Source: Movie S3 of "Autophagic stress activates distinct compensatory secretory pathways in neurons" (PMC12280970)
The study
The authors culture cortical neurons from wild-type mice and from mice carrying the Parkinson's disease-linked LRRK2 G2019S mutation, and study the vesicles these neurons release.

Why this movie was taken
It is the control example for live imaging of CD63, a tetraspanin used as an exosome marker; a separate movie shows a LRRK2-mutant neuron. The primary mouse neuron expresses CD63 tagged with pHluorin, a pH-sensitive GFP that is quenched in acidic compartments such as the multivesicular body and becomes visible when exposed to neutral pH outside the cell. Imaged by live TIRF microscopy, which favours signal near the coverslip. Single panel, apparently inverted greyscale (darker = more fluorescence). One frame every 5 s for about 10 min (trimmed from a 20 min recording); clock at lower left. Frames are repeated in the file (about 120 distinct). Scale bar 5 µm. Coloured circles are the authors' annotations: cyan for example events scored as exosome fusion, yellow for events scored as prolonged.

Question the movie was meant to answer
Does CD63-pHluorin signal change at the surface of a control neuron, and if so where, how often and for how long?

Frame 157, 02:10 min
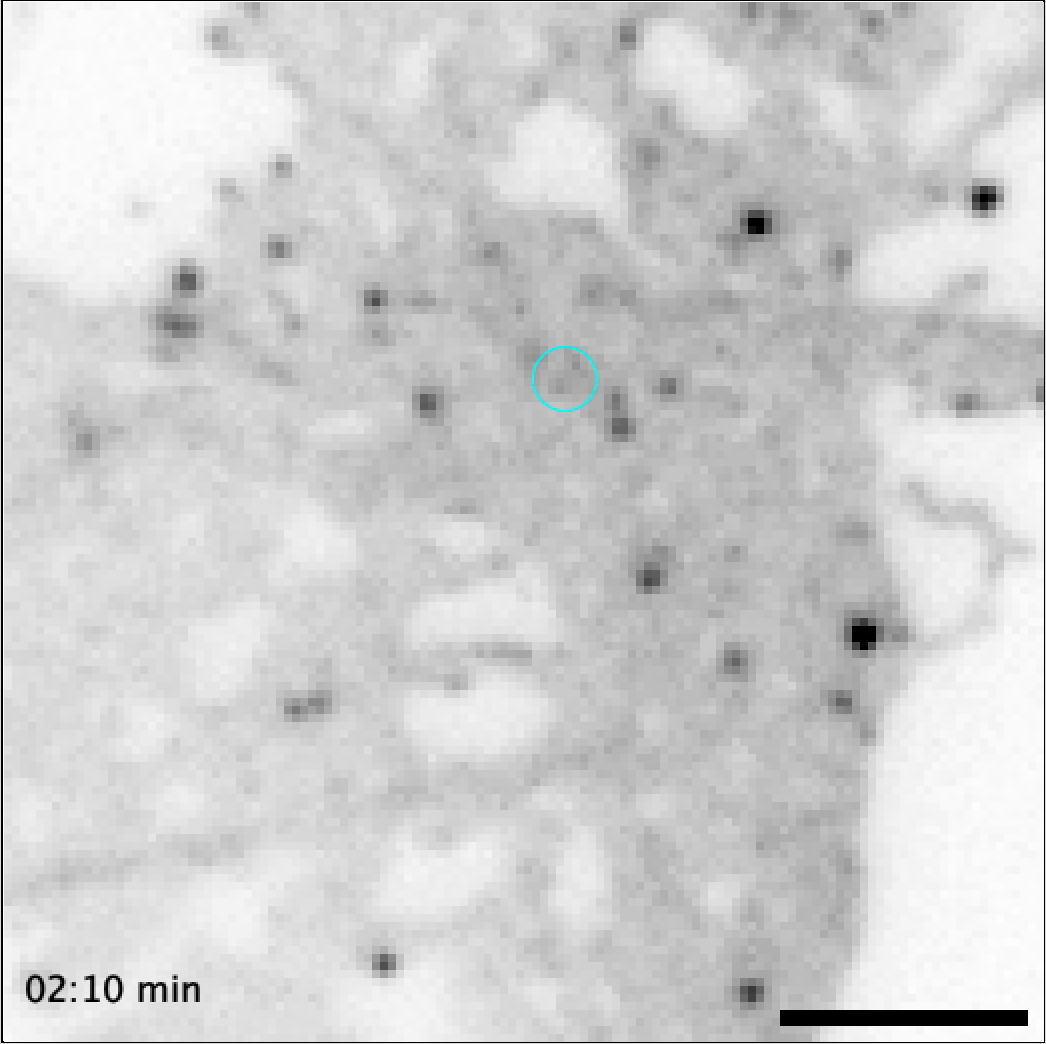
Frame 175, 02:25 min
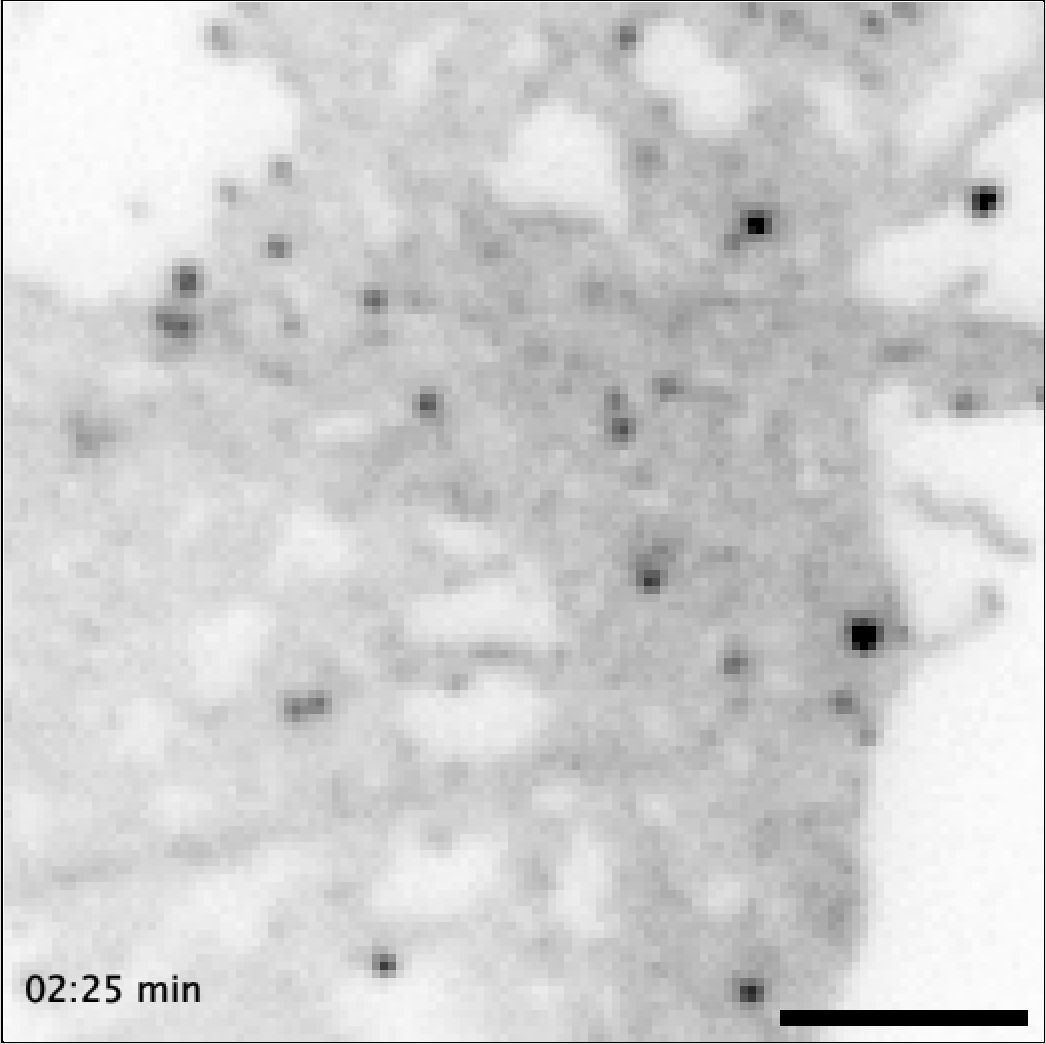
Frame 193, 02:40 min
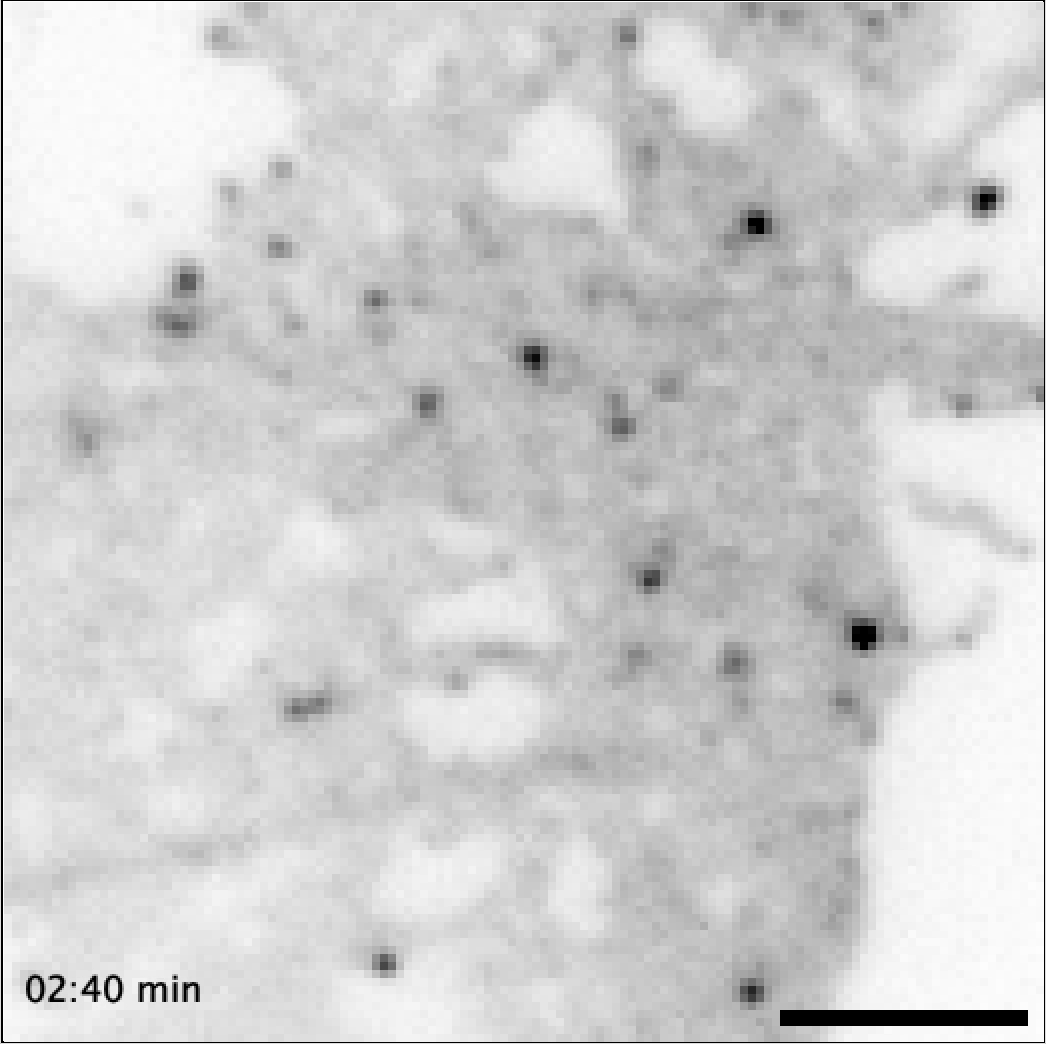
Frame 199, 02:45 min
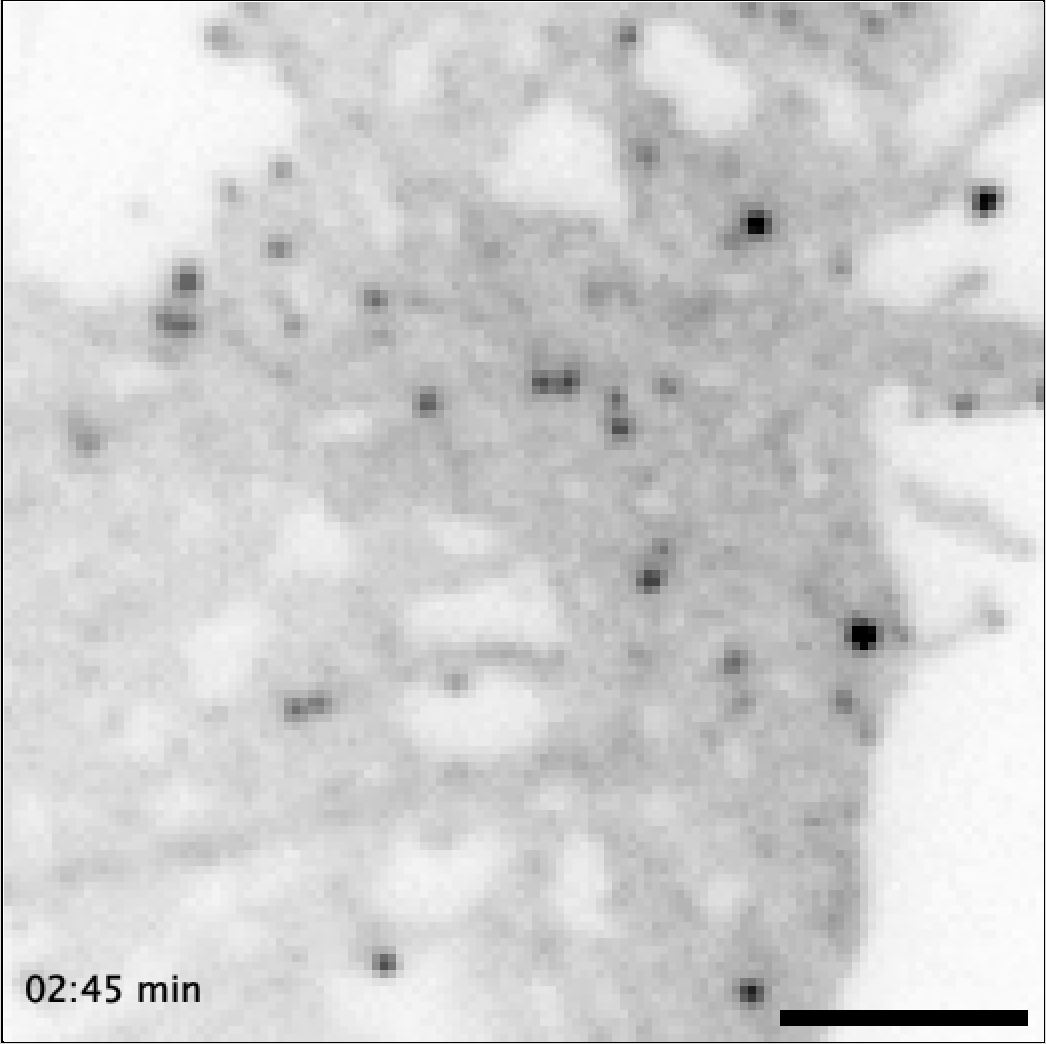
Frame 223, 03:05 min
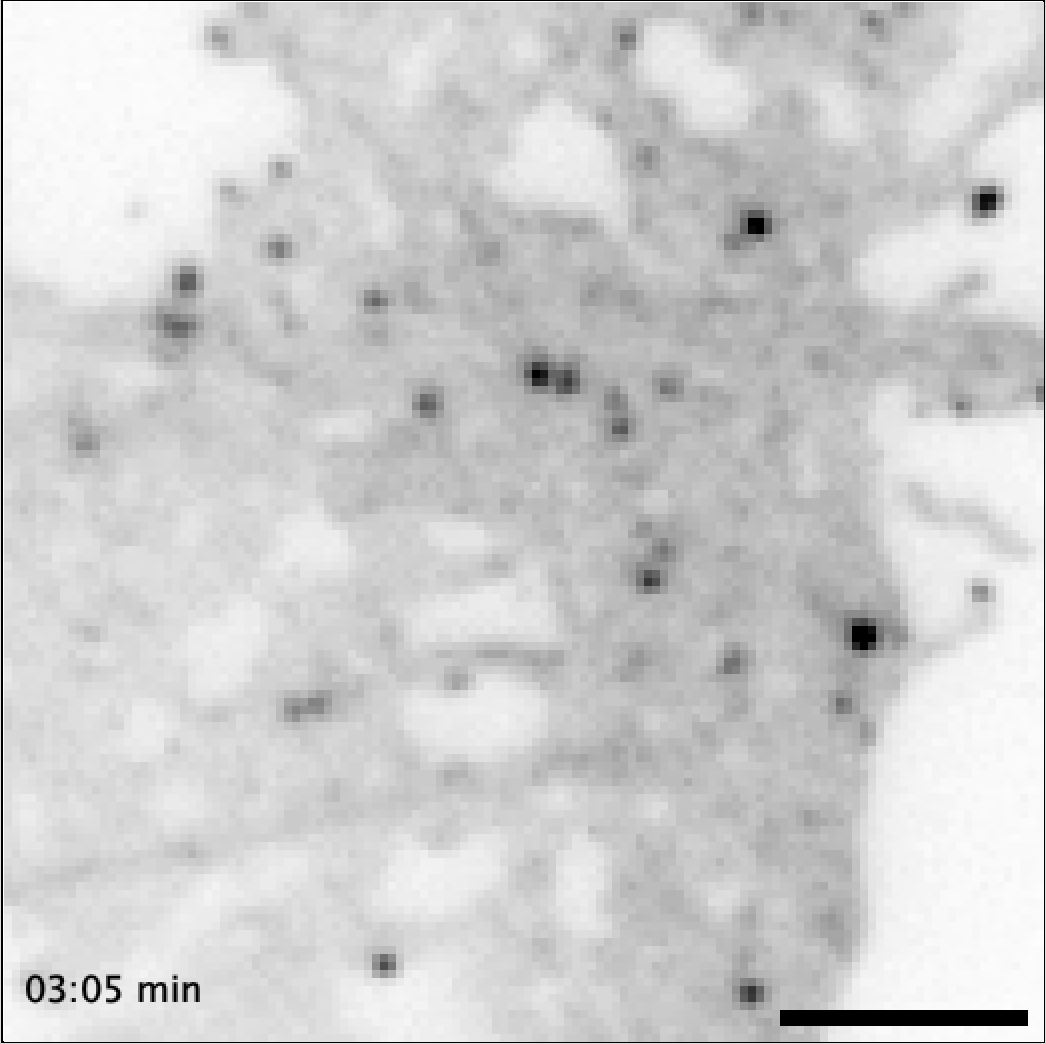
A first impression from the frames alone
CD63 seems to change places among neighbouring sites, so several scored events may be one restless compartment. Seen: A goes dark at 02:10 and B shows a punctum at 02:15. B flares at 02:40, but by 02:45 it is gone and a pair stands at C and A. The pair has faded by 03:20, when B is lit again, and by 03:30 B is dim while C and A are bright. A and B keep their positions within resolution, whereas C shifts by a few tenths of a µm. The brightest signal sits at B or at C/A in turn, rarely at both. Established: MVB fusion should neutralise one site, followed by decay or spread. Independent fusions need not alternate. Inference: one near-neutral endosome, possibly tubular, or a tethered vesicle cluster could be moving among neighbouring anchor points. The authors' two fusion events and one prolonged event would then not be independent, which would affect any event count. Gaps such as 02:10 and 02:25 leave the link unproven.

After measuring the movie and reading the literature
CD63 light hops between neighbouring spots, unscored
In one control neuron, light left one CD63 spot as two neighbours within 0.8 µm lit up with the same total, but none of the three circled release events there was shown to begin by such a transfer.

The reader proposed that CD63 swaps among three places, so that two scored fusions and one prolonged event are not independent. The wider claim fails the tests available; one narrow part survives.

Against it first. I fitted light at A, B and C in every frame. Only 4 of 31 brightness steps up to 4:05 pair a loss with a gain. A handover that conserves light was shown at 0 of the 3 scored onsets. A at 0:45 brightened without a donor. C, circled from 3:25, brightened mainly at 3:30, together with A, and the total rose by 1314. B, also circled from 3:25, was falling then. At 2:10 A's light was lost, not passed to B. B does not alternate with A and C (r = 0.05, p about 0.5), and A and B remain lit together for the last six minutes, so there are at least two structures.

What survives is unscored. At 2:45 B loses 1386 units while C gains 652 and A 731, leaving the total unchanged (2300 to 2297; quiet-frame SD 205). A smaller reverse exchange occurs at 3:20. C and A, 0.55 µm apart, also brighten and dim together (frame-change r = 0.80), while static neighbours stay flat. A simple inference is one bright compartment, or two tethered parts, moving briefly between these places. But B's own flare at 2:40 arrived without a donor, so new light appears as well as moving light. Reversible opening of docked compartments, known for receptor vesicles in neurons, or vertical bobbing in the TIRF field could explain those shared changes.

Loss-gain pairs within 0.35-1.3 µm exceed time-shifted chance in both CD63 movies (6 vs 1.4; 24 vs 6.2). Yet within this cluster the excess is not significant (p 0.13-0.14), and in the mutant movie 21 of 24 pairs come from one void-rim region. A scored circle lies there, on a place lit earlier. This is one restless place per movie at most, not a general property.

The source paper does not show it in what I read: Fig. 5 uses single-spot crops, Fig. S4 durations, Fig. S5 widely spaced stills and line kymographs. The reporter's makers already warn that neutral vesicles and retained material can inflate counts. The cause is untested: identity, pH and exocytosis need a red pH-insensitive tag and faster imaging. One cluster in one control neuron says nothing about the size of any counting error or about the mutant-control difference.

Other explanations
1. Reversible opening/reacidification (kiss-and-run) of one or several docked compartments, about 25%. For: total light rises and falls without a donor (+1137 at 2:40, +1314 at 3:30, -1667 at 4:00), A flares twice; known for receptor vesicles in neurons. Against: does not by itself give the 2:45 balance; no pH test.
2. Vertical bobbing of a shared organelle in the TIRF field, about 10%. For: A and C brighten and dim together while neighbours stay flat. Against: does not give B to C/A exchange. Untested.
3. Independent fusions at a crowded spot (the scoring), about 15%. For: new light, without a donor, at A 0:45 and around C 3:30. Against: A-C covariance; A and B lit before their circles.
4. Retained or re-endocytosed exosome cluster moving, about 4%: CD63 material can stay at the membrane and endocytosed deposits acidify in 2-11 min. Against: switches within 5 s.
5. Drift, global focus or display artefact, about 1%: controls exclude it.

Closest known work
Nearest: PMC4217495 (opened, passages): persistent receptor-pHluorin events in cultured neurons come from vesicles that close, reacidify and reopen at one spot, making hot spots. Same: repeated events from one compartment. Left as new: CD63, and one conserved split from one spot to two neighbours; mechanism untested.
PMC5839777 (opened, discussion read): CD63-pHluorin TIRF; warns of overestimated release through fusion of acidic MVBs with neutral vesicles and through vesicles stuck at the membrane. Linked sites not found in the parts read.
PMC7190671 (opened, passages): dual-colour CD63 follows MVB movement and uptake; the missing control.
PMC7080514 (keyword search only, no matches; abstract). PMC8289845, PMC6080937: abstracts only.

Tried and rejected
Transfer at scored onsets: 0 of 3 demonstrated. Alternation as a rule: r about 0. A to B at 2:10: light not conserved. Hops as a cell-wide property of S4: rejected, 21 of 24 pairs are in one region. Drift, global focus and bleed: rejected. S3 pair statistics: p 0.009 at thresholds 20 and 25 but 0.09 at 30; after excluding bright static spots p 0.018 and 0.009, and within the cluster p 0.13-0.14. S4 brightest-spot tracking jumps between static spots, so descriptive only.

